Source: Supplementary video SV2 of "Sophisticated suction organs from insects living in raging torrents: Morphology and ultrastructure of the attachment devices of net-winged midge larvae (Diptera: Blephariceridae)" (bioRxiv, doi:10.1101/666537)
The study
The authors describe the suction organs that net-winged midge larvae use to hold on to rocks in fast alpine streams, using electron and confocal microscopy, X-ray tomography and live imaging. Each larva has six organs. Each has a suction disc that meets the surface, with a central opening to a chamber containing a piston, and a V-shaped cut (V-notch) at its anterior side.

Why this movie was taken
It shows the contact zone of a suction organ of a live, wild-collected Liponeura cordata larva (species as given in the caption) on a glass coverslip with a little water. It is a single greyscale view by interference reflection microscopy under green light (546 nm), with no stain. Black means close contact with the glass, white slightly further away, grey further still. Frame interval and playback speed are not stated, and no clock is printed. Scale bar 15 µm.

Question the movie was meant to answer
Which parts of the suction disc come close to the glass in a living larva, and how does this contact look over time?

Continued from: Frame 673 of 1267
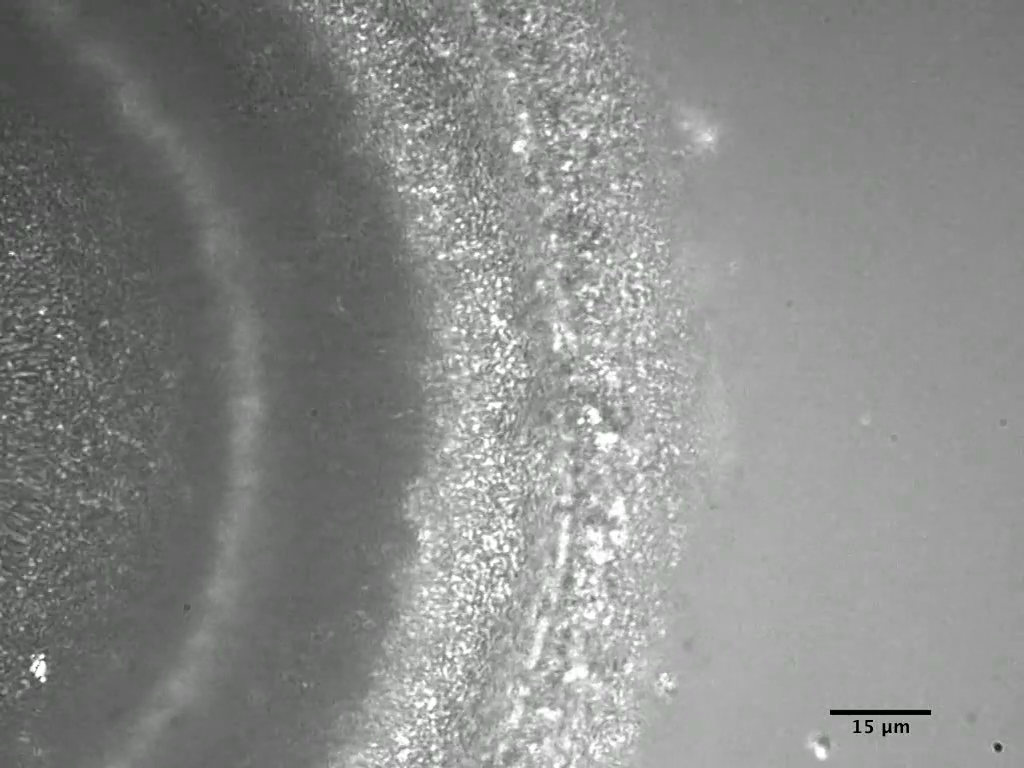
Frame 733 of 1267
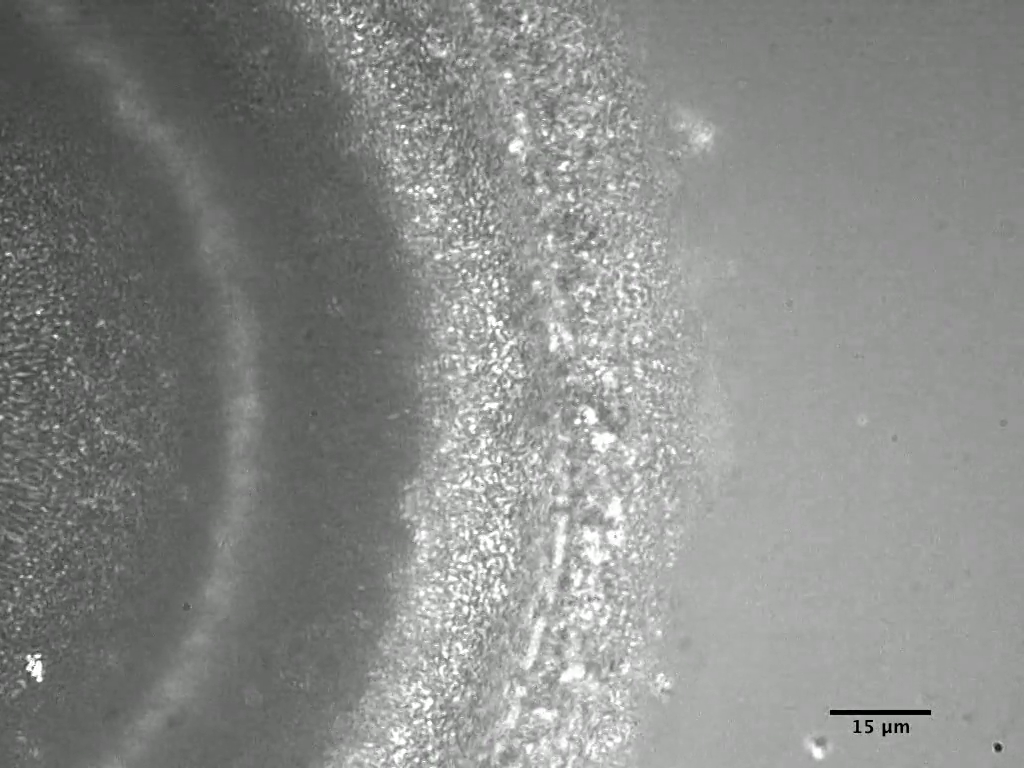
The organ holds still, and the margin opposite the notch keeps its arrangement: the packed bright elements, the broken line and the outer clumps show no local lifting, spreading or new contact. The disc drifts less than 1 µm, and nearby specks on the glass move by a similar small amount, so this is not convincing slip. The slight dimming covers disc and open water alike, so it is not a change in contact.

With the view settled, the short, curved elements of the inner margin persist and so are not motion blur. They show no shared direction, which fits a dense, irregular stand of microtrichia better than a uniformly leaning one. In the inner ring, the elements nearest the opening remain elongated and some now look like small loops, probably outlines of spines or a slight focus change.

The thin flecks inside the ragged inner edge keep their places and stay separate from it, so particles remain as likely as spines.

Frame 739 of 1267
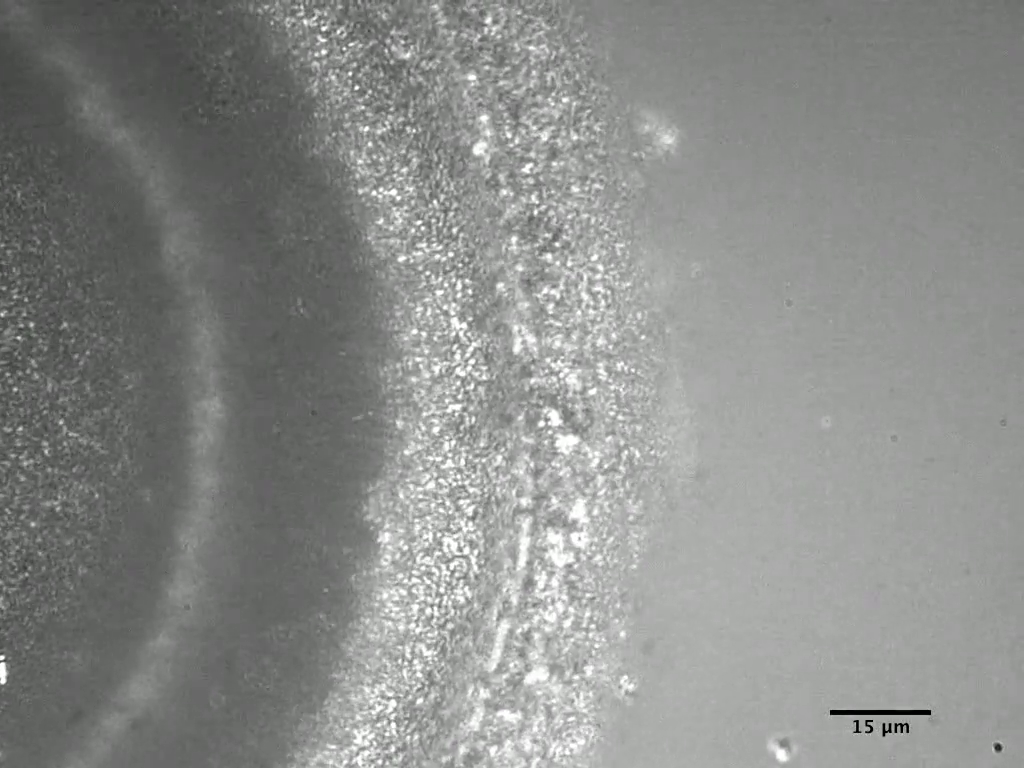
The organ holds its grip with no sign of slip or release. The disc shifts about 5 µm, mostly in the first two frames, and the specks on the glass beyond the rim travel the same distance, so the stage has probably moved again. Fold, smooth zone and margin keep their spacing, and the broken line and bright clumps are not stretched or rearranged, so the rim is not visibly flexing.

The thin flecks beside the inner rim move with the disc rather than drifting inward. They are therefore probably stuck to cuticle or glass, which does not settle whether they are spines or particles. No leak is seen sweeping them through the rim, though this interval is too short to show that the seal is tight. A few dark dots, including one in the smooth zone, stay fixed in the image and are dust in the optics, not particles carried by flow.

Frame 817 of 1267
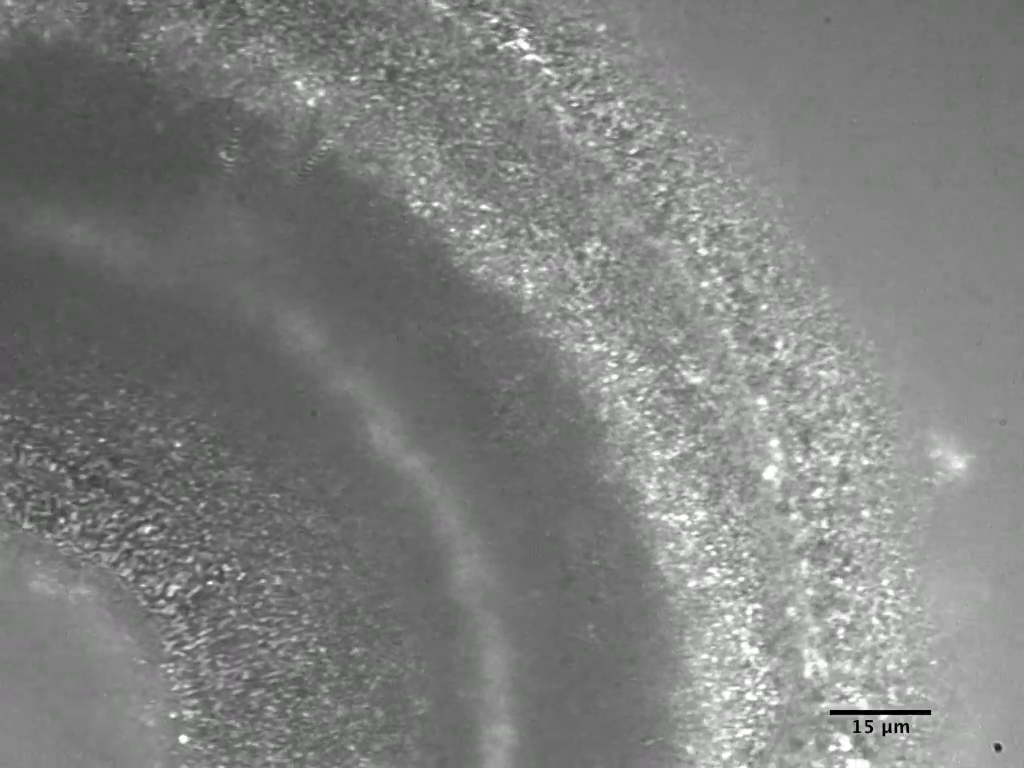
The organ holds on as a rigid unit while the view travels about 65 µm around its flank. Movement begins only after a still spell and comes in steps, first along the rim and then sideways. Margin, fold and the bright clump outside the rim keep their spacing throughout, which favours further stage movement over crawling.

The concentric plan continues here: the margin is again about 40 µm wide, unbroken along the visible arc, and the fold lies about 48 µm from the opening, much as on the other sides. The bright line, probably the sealing rim, is broken into short segments, so its height above the glass probably varies.

At the ragged inner margin, two slender projections carry ladder-like bands that move with the disc. The bands are probably interference fringes along hairs that slope away from the glass. In the related Blepharicera, six sensilla sit symmetrically about the line through the notch (PMC7286893), so these could be sensory hairs reporting contact, although adhering filaments could look the same. Sideways motion now stretches the elements of the margin, so their lean cannot be judged, and the opening shows no clear piston stroke.

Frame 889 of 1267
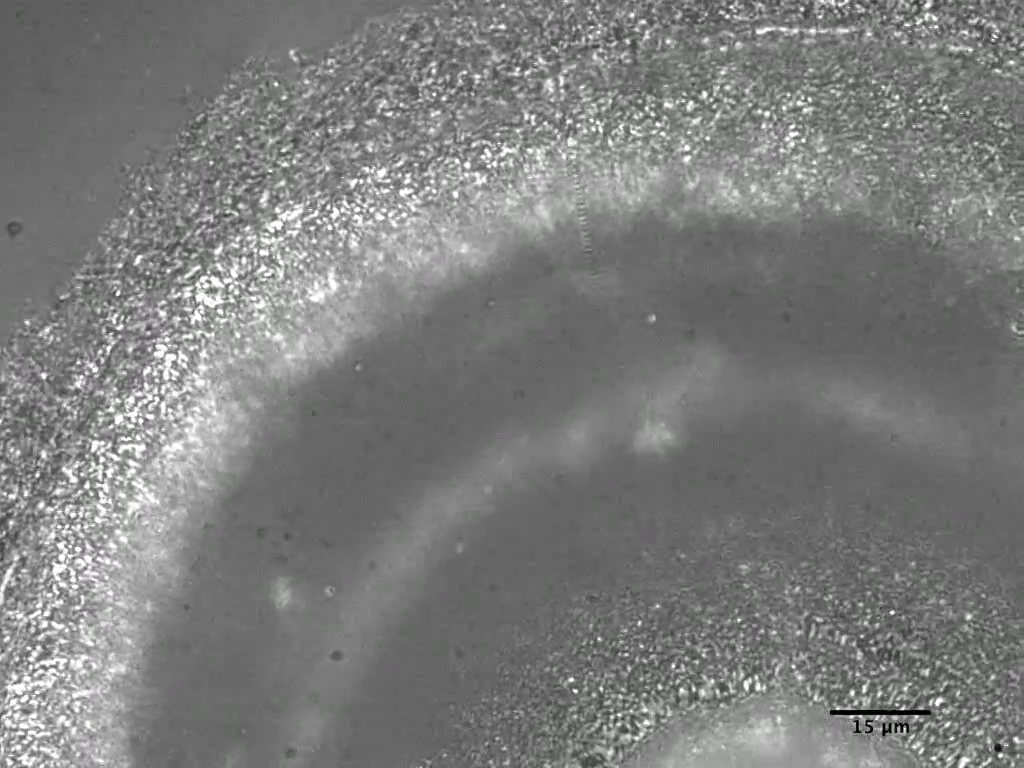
The organ keeps its grip while the view travels about 120 µm around to the opposite flank. The clump on the fold and a nearby speck in the smooth zone keep the same spacing, so the disc moves as a rigid unit, probably with the stage. That speck is probably stuck to glass or cuticle, and no leak is seen sweeping particles through the raised zone.

The margin is again about 40 µm wide, with no second notch. Its inner edge is a soft pale fringe with faint radial striations, beside sharper points farther out; microtrichia there probably stand clear of the glass as the cuticle arches away. A sharp segment of the bright line, the probable sealing rim, reaches onto this flank and then becomes hard to follow along the arc toward the notch. Another banded hair crosses the margin's inner edge, well apart from the two seen before, so such hairs recur around the disc.

The fold looks offset near the clump, though it is blurred at this focus, so a break is uncertain. Some elements beside the opening look radially elongated although travel was sideways, so motion blur alone does not explain them. The piston shows no clear stroke.

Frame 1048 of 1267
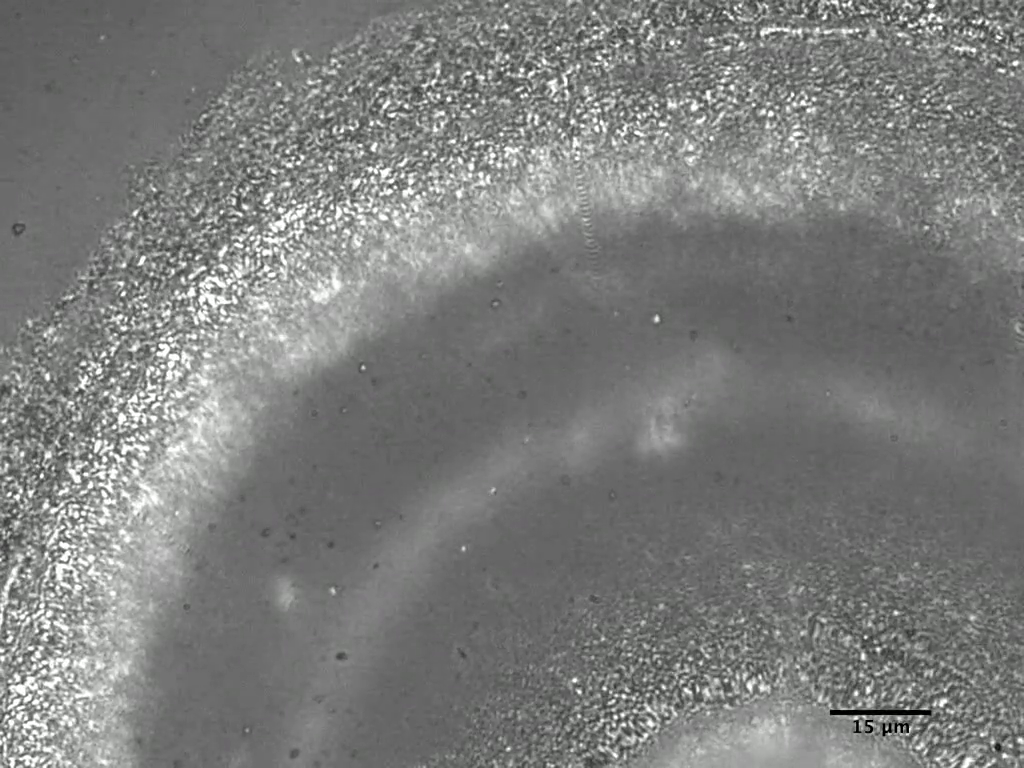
The organ keeps its grip while the focus probably sweeps into the disc, back to the glass, briefly past it, and back again. Disc and glass-level specks shift together by under 1 µm, so nothing suggests slip or detachment, even when all contact points blur.

The sweep shows how the disc arches. The outer margin sharpens with the specks, its many dark points marking close contact. Deeper in, the outer margin blurs while its pale inner fringe resolves into dense bright points. This supports microtrichia there standing clear of the glass, so the margin probably grades from contact outside to raised cuticle inside.

The fold sharpens at that same deeper level into a narrow, nearly continuous arc carrying a few bright grains, with a short side spur beside the clump. So fine grains are present on this side too, and glass-level views hide them. The clump sharpens with the fold and is probably attached to cuticle, whereas the small speck nearest the clump sharpens at the glass. Bright points within the opening also appear only at the deeper focus, so they are not evidence of a piston stroke.

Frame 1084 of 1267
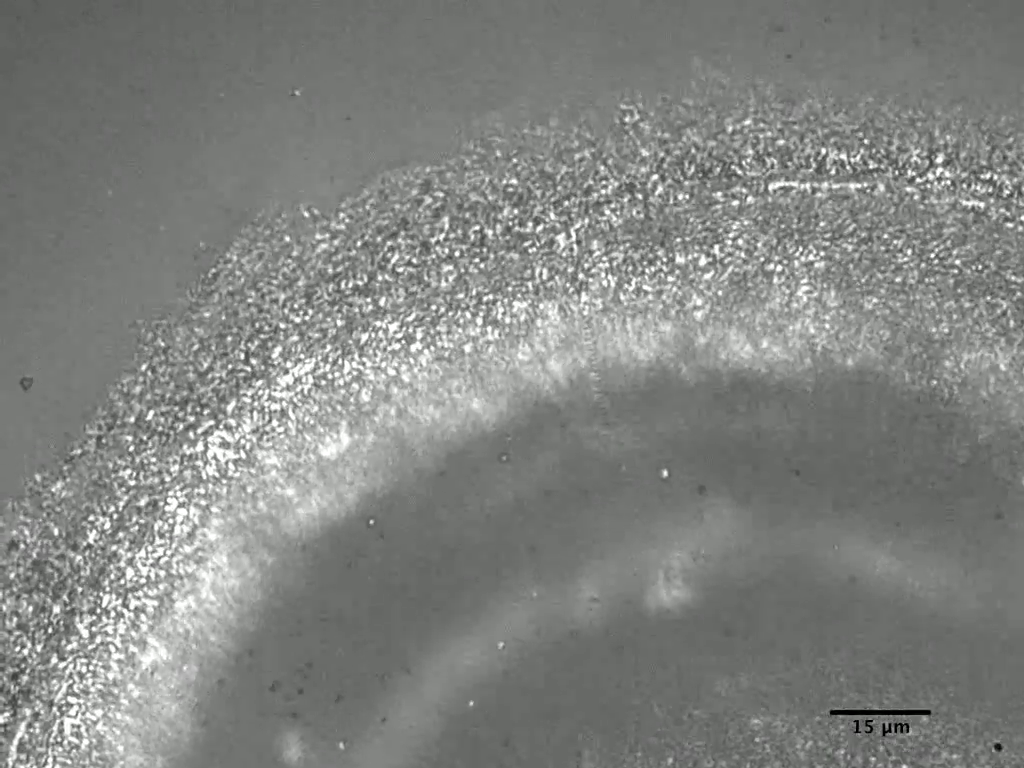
The organ is still holding as a rigid unit. Nothing changes at first, and then the whole disc travels about 23 µm. The specks on the bare glass, the clump on the fold and the small dark dots under the smooth zone all keep pace, so the stage is probably moving, not the larva. Those dots hold their spacing while the margin beside them stays unchanged, giving no sign of water leaking in and sweeping particles along.

The move exposes the disc's outer edge along this arc. It is ragged, not a sharp lip, with a few faint wisps reaching past it. Toward the side where the bright line runs, the outermost few micrometres look soft and grey, while crisp dark contact points lie farther in, near the line. The cuticle there may thin to a fringe that only partly reaches the glass, leaving closer contact just inside it. The disc still appears to be moving, however, so blur could exaggerate this.

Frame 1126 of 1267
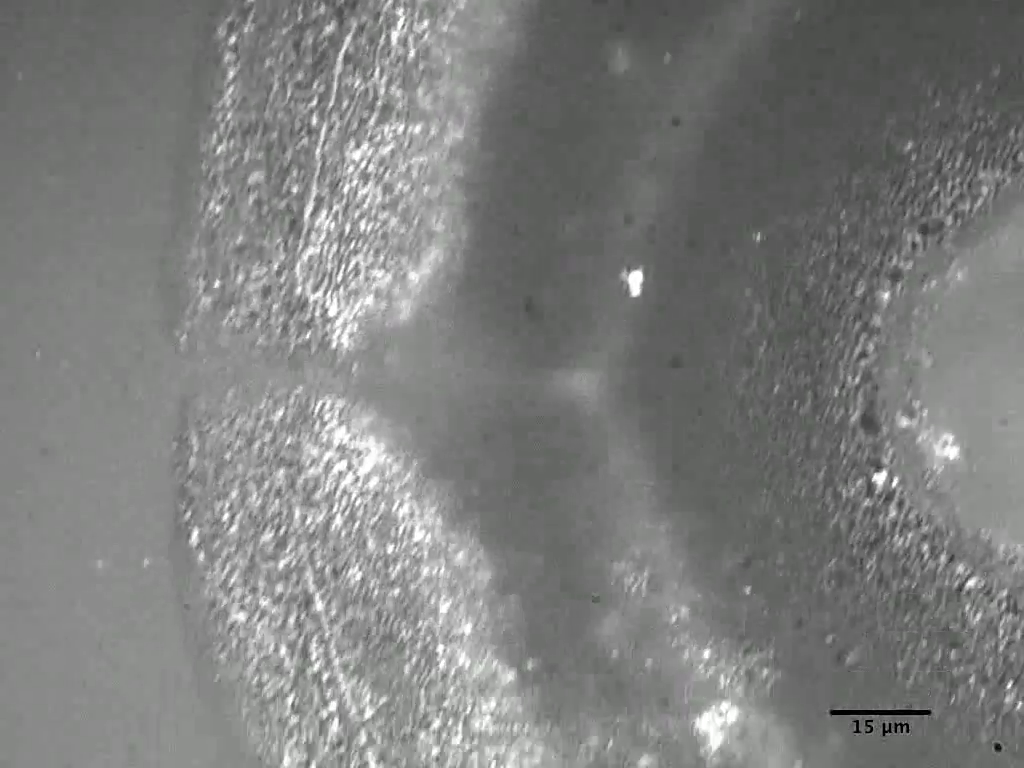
The organ keeps its grip as the view returns to the V-notch. It barely moves at first, then the whole disc travels about 115 µm. The clump, fold, fork and particles near the fold keep their spacing, so this is probably the stage moving again. The notch gap is still about 5 to 6 µm at its narrowest and flares inward, and the inner contact ring faces it unbroken. The larva has not visibly worked the notch or piston; a locked muscle state and passive adhesion would both look this way.

The bright line appears in the margin on both sides of the notch and, on one side, hooks inward at the lip. If the line is the sealing rim, the seal does not simply stop at the notch but turns in along its lip, where the two lips could be pressed together or drawn apart. The fringe outside the line is cut by the notch as well.

Coarse clusters crowd one arm of the fork and are sparse on the other, so these are probably trapped grit. The fine grains seen along both arms when the focus was deeper are blurred here and may still be cuticular projections. Motion blur prevents judging microtrichial lean.

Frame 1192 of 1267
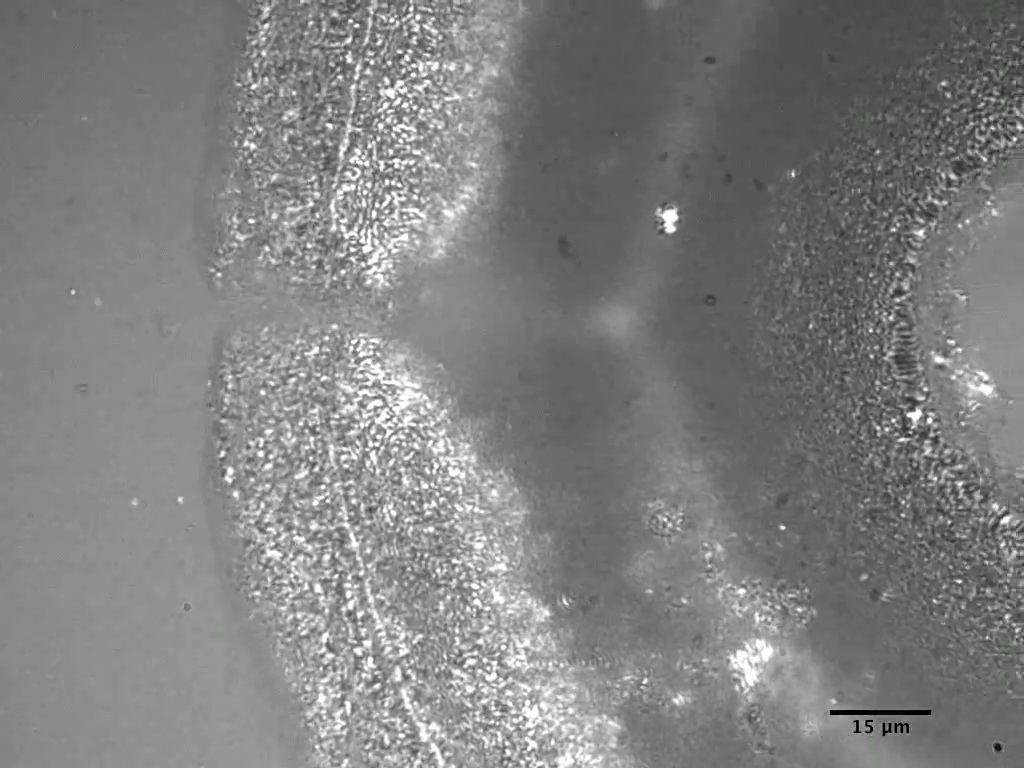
The organ keeps its hold while the view runs on almost 40 µm past the notch, pauses, returns about 25 µm and steps sideways, for a net shift of about 10 µm. Disc and specks on bare glass travel together, so the stage is probably moving. During the pause the stretch of margin from the first frame is back in view, with its bright clump and poorly contacting patch. Many of its contact points lie exactly where they did then, so this contact is long-lasting, with no detectable creep over the glass.

The notch is still about 6 µm wide, and the faint points between its lips support a partial bridge of cuticle there.

With less blur, the microtrichia-bearing margin inward of the hooked line shows short elements in curved rows that bend around the lip. The disc's surface pattern therefore probably follows this free edge, although interference fringes could exaggerate the rows.

Short parallel bars, pointing along the radius, line the notch side of the opening. Blepharicera suckers have similar radial stripes around the central hole (PMC7286893), so these may be wrinkles or ridges of cuticle.

A thin banded filament crosses the margin's inner edge, near a rounded granular cluster about 5 µm across. It resembles the banded hairs elsewhere on the disc and is more likely a hair than debris; the cluster may be trapped dirt.

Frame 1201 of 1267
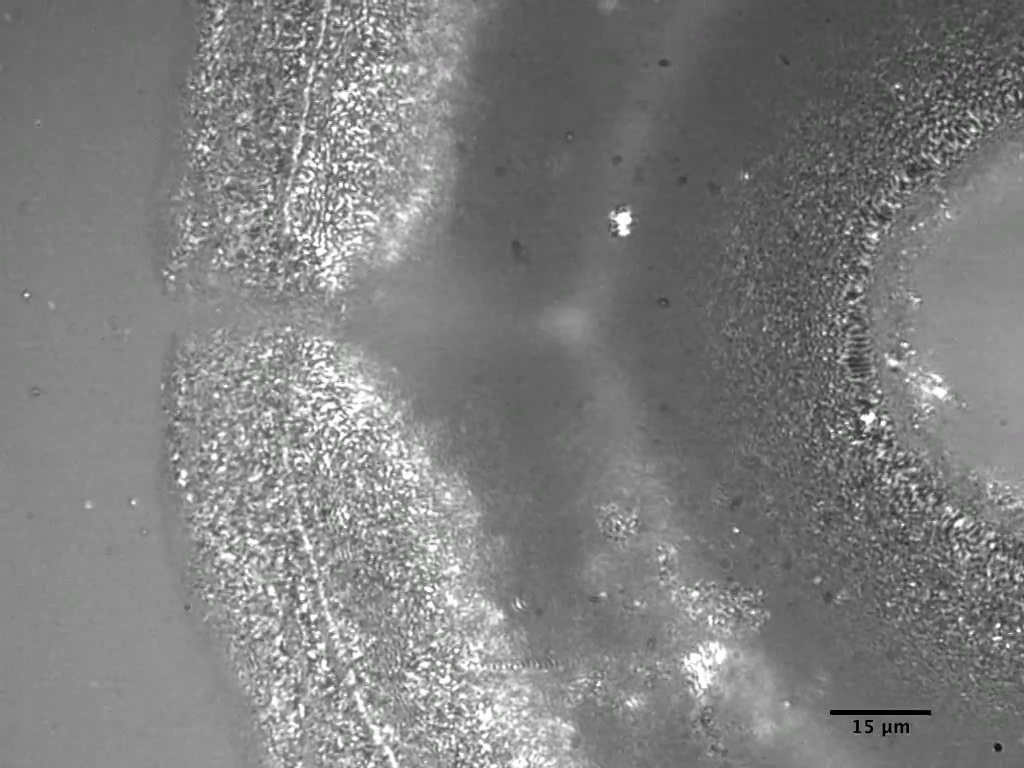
The organ keeps its hold while the view shifts again: the disc moves about 7 µm, quickly at first and then more slowly, and the specks on bare glass beyond the rim travel the same distance. The stage has therefore probably moved, not the larva. The notch lips keep their separation, and the filament, granular cluster and clumps on the fold do not drift relative to the disc, so no leak is seen carrying particles through.

The radial bars at the opening lie parallel to this movement, so motion blur could have mimicked them. They remain distinct as the movement slows, which supports real ridges or spines along the border.

Just inside them, scattered bright points and a clump keep their distance from the border, showing no local movement that would suggest a piston stroke. They are the same points and clump seen when the whole opening was in view, so this material, probably trapped debris or small projections, stays put at the opening's notch-side edge.

